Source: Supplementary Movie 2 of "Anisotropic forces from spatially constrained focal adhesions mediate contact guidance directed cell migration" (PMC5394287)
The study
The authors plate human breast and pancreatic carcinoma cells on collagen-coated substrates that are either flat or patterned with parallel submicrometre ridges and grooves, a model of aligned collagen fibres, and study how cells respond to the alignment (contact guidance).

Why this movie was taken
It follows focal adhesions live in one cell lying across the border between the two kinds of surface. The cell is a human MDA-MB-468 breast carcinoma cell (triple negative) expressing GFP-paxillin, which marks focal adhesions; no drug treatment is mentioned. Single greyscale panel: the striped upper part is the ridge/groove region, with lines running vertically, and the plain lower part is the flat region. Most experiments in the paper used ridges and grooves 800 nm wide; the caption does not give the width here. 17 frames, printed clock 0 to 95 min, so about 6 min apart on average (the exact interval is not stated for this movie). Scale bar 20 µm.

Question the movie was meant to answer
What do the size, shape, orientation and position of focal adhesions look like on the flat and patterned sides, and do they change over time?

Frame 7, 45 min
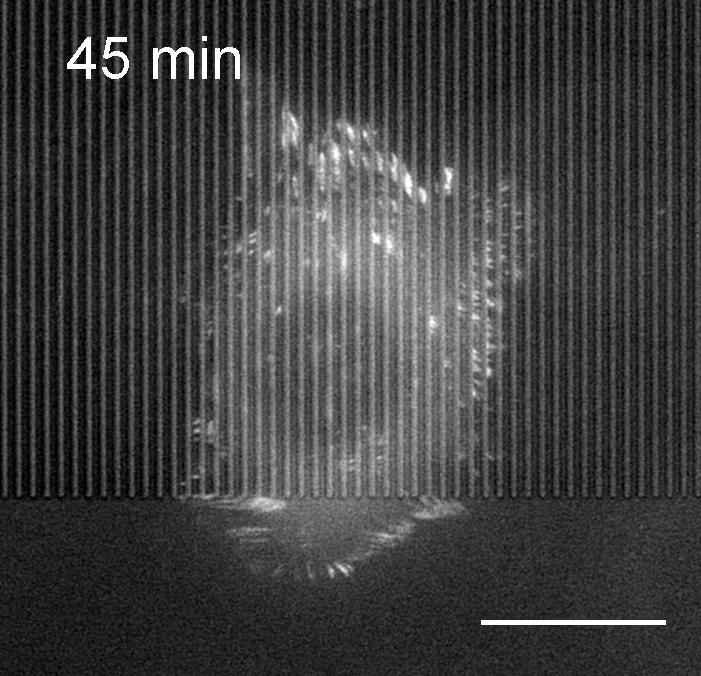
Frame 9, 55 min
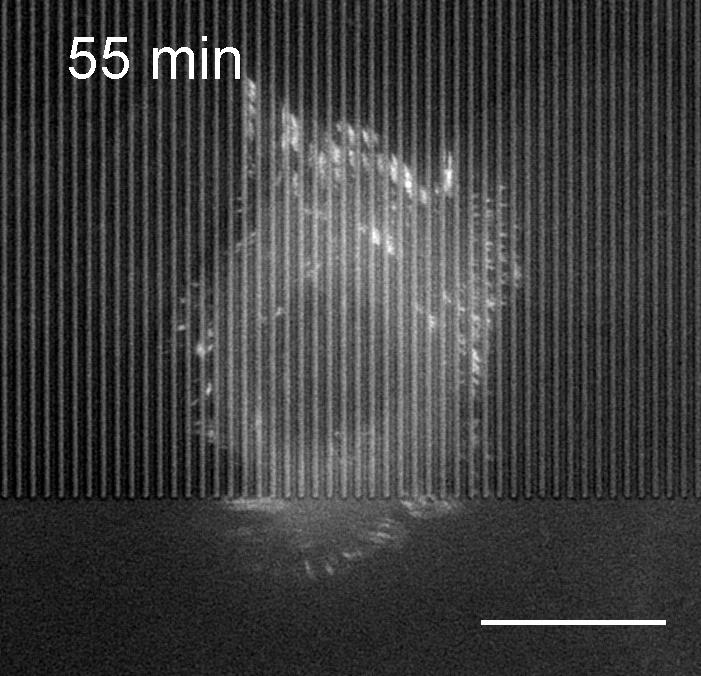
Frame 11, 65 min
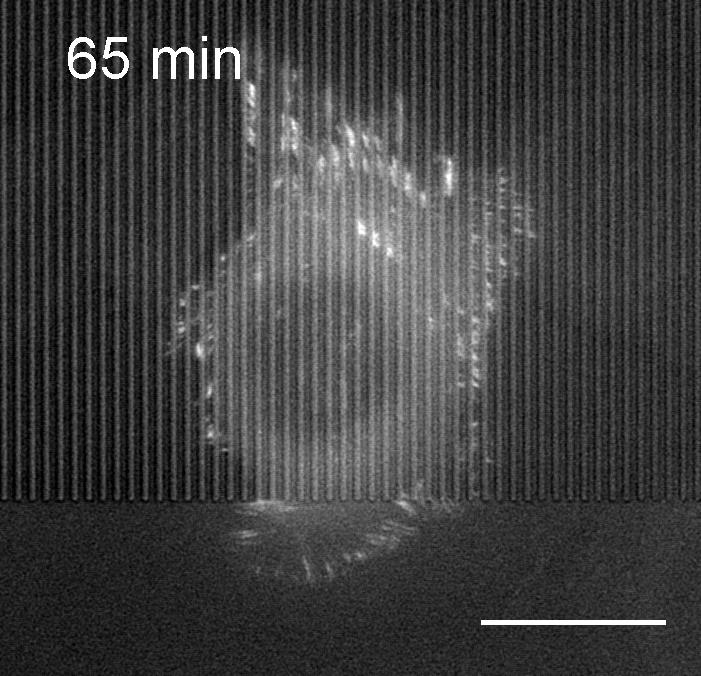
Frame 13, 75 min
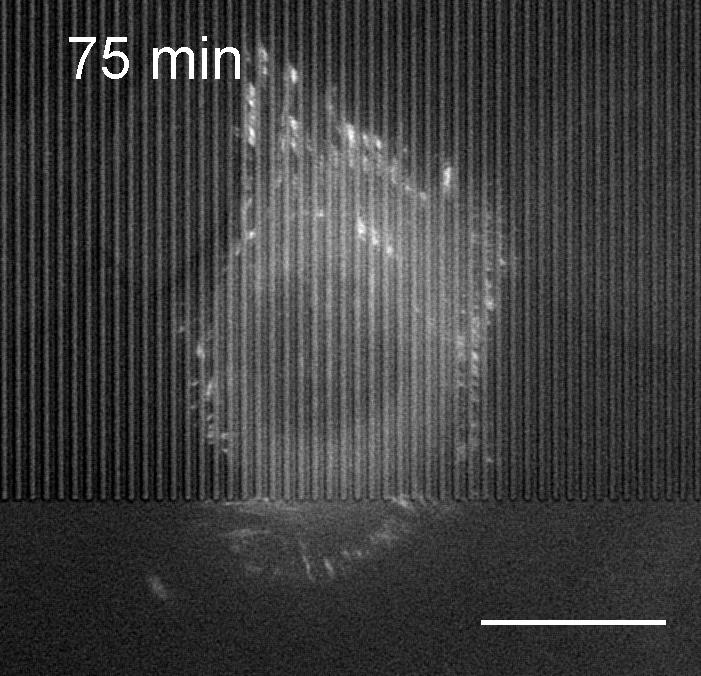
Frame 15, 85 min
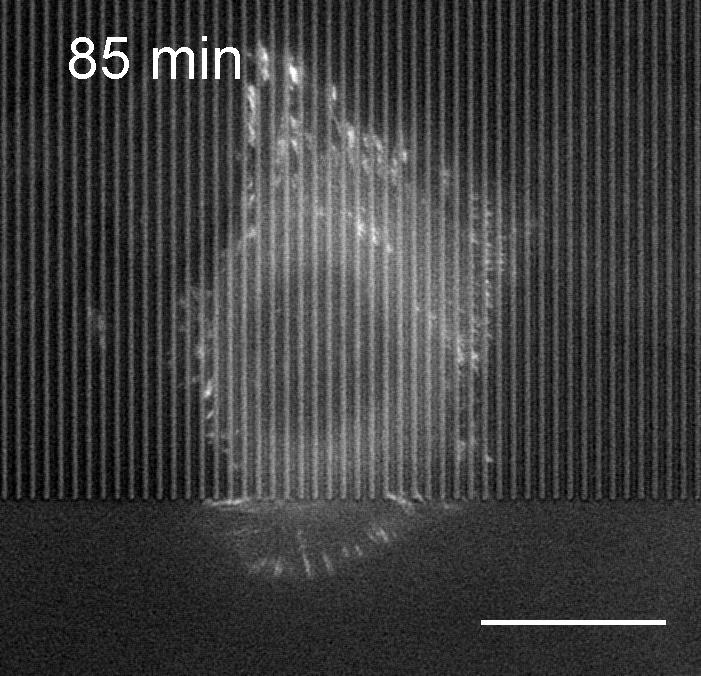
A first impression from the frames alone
An oblique line of adhesions, crossing many ridges, links the inner row to a bright flank adhesion. Seen: from 45 min the inner row of spots, roughly one per ridge, slants across the cell. Beyond it, an isolated interior spot lies on the way to the widened flank at 45-65 min. From about 75 to 95 min fainter spots join the two into a nearly straight oblique line ending at a bright flank cluster. The line runs roughly parallel to the slanted front. Known: transverse arcs and ventral stress fibres can organise adhesions along their length or at their ends. Inference: one contractile cable may cross the ridges obliquely, so internal actin would not simply follow the ridges even while end adhesions do. The notes describe only the inner row, not its continuation to the flank.

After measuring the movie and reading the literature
Broken oblique adhesion rows cross the ridges
In one cancer cell on fine parallel ridges, adhesions inside the cell lined up in two staggered oblique rows across the ridges, which fits the curved actin bundles already known in this cell line, although actin was not imaged here.

The tests that would show a cable, actin and myosin imaged with paxillin or laser cutting, cannot be run on these movies. Everything about a cable below is therefore inference; what is seen is paxillin spots in one cell.

On this surface adhesions are confined to single stripes, and the paper argues that actin in guided cells mostly follows the ridges. The question was whether adhesions inside this MDA-MB-468 cell line up obliquely across many ridges as far as the right flank.

They do, in pieces. Four inner spots form a row at 40 degrees and five others a row at 43 degrees ending on a flank adhesion, about one per 1.52 um period. The best automatic line takes three spots from each row and beats shuffled positions (p = 0.008), and all nine fit one line to 0.51 um, so the first reader's line has support. But the rows are staggered by about 3 um, the stripe between them is empty by a measure that detects the lower row, and the flank adhesion was there at 0 min. The lower row began at 30-50 min, not 75.

The larger adhesions lie within about 25 degrees of the ridges although the rows are oblique, so paxillin gives no sign of pulling along a row.

The likeliest cause is the curved actin this line is known for. The source paper's fixed MDA-MB-468 cells show actin bundles crossing ridges with vinculin dots along them, and its text calls these cortical actin rings. The second MDA-MB-468 cell, Movie 4, also has transverse inner rows; the MDA-MB-231 movie is too poor to serve as a negative. A rival is that the row is what the old front left behind, which fits its oldest spots but less well the three that appeared later. A single straight cable remains possible.

I also asked whether rows grow one ridge at a time. In Movie 4, new deep adhesions had their older neighbour on the outer side in 26 cases and on the inner side in 4 (shuffled onset p = 0.004), which suggests inward growth. In the main movie the count was 6 against 2 (p = 0.22), so it is not confirmed. Having an older neighbour at all was no commoner than with shuffled onset times in either movie.

So the arrangement is a live example of something the paper already shows in fixed cells. The order of assembly, seen in one of two cells, is the only new lead.

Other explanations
(1) One straight oblique cable from inner row to flank (first reader), about 20%. For: six-column best line, p = 0.008, spanning both rows. Against: stagger, empty gap, end adhesion present from 0 min.
(2) Adhesions left behind by the former front cluster or margin, no bundle needed, about 20%. For: x=389 and the y about 250 spots exist behind the front from frame 1; new spots in this cell show no significant order. Against: x=375, 361 and 347 appear later, inside the cell.
(3) Chance alignment or stripe moire, about 5%. For: the region was chosen after looking and shuffling y does not preserve clustering near the flank. Against: p = 0.008, persistence, survival of per-column stripe removal.

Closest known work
Nearest: PMC5394287 (source, opened). Same: line, substrate, curved actin across ridges with small adhesions. Differs: fixed cells, no live row or order of assembly. What is left as new is only how such rows assemble.
PMC2995739 (opened, passages): F-actin and adhesions perpendicular to the cell axis in side protrusions of fibroblasts on nanogrooves; not inner rows.
PMC7877910 (opened, passages): cortical stress fibres arise de novo in the ventral cortex, half-life about 25 min, some over 1.5 h; not about ridges in the passages read.
PMC3718327 (opened, passages): transverse arcs do not bind focal adhesions directly; ventral stress fibres end in adhesions at both ends. A plain transverse arc therefore fits a row poorly.
PMC7357833 and PMC9203963 (opened, passages): no inner rows in what I read.
PMC3303860 (not opened, abstract): dot-like focal adhesions along basal stress fibres in renal artery endothelium.
PMC4714978 (not opened, abstract): arcs as precursors of ventral stress fibres.

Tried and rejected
Continuous join between the rows: not found. Outward growth from inner row to flank: not supported, since x=432 precedes x=417 and the flank spot is present at 0 min. Adhesions stretched along the row: not seen in the larger spots. 'A new spot needs an older neighbour': looked strong in Movie 4 against random positions (47 of 61 against 24.4, p = 0.002) but vanished against shuffled onset times (47 against 49.7), so it only reflects clustered positions; only the outer-first direction remained. First lower-row fit mixed in flank spots (RMS 1.09 um) and was redone by hand. A check returned no output and was replaced by checks. Stripe moire, duplicate frames: rejected.

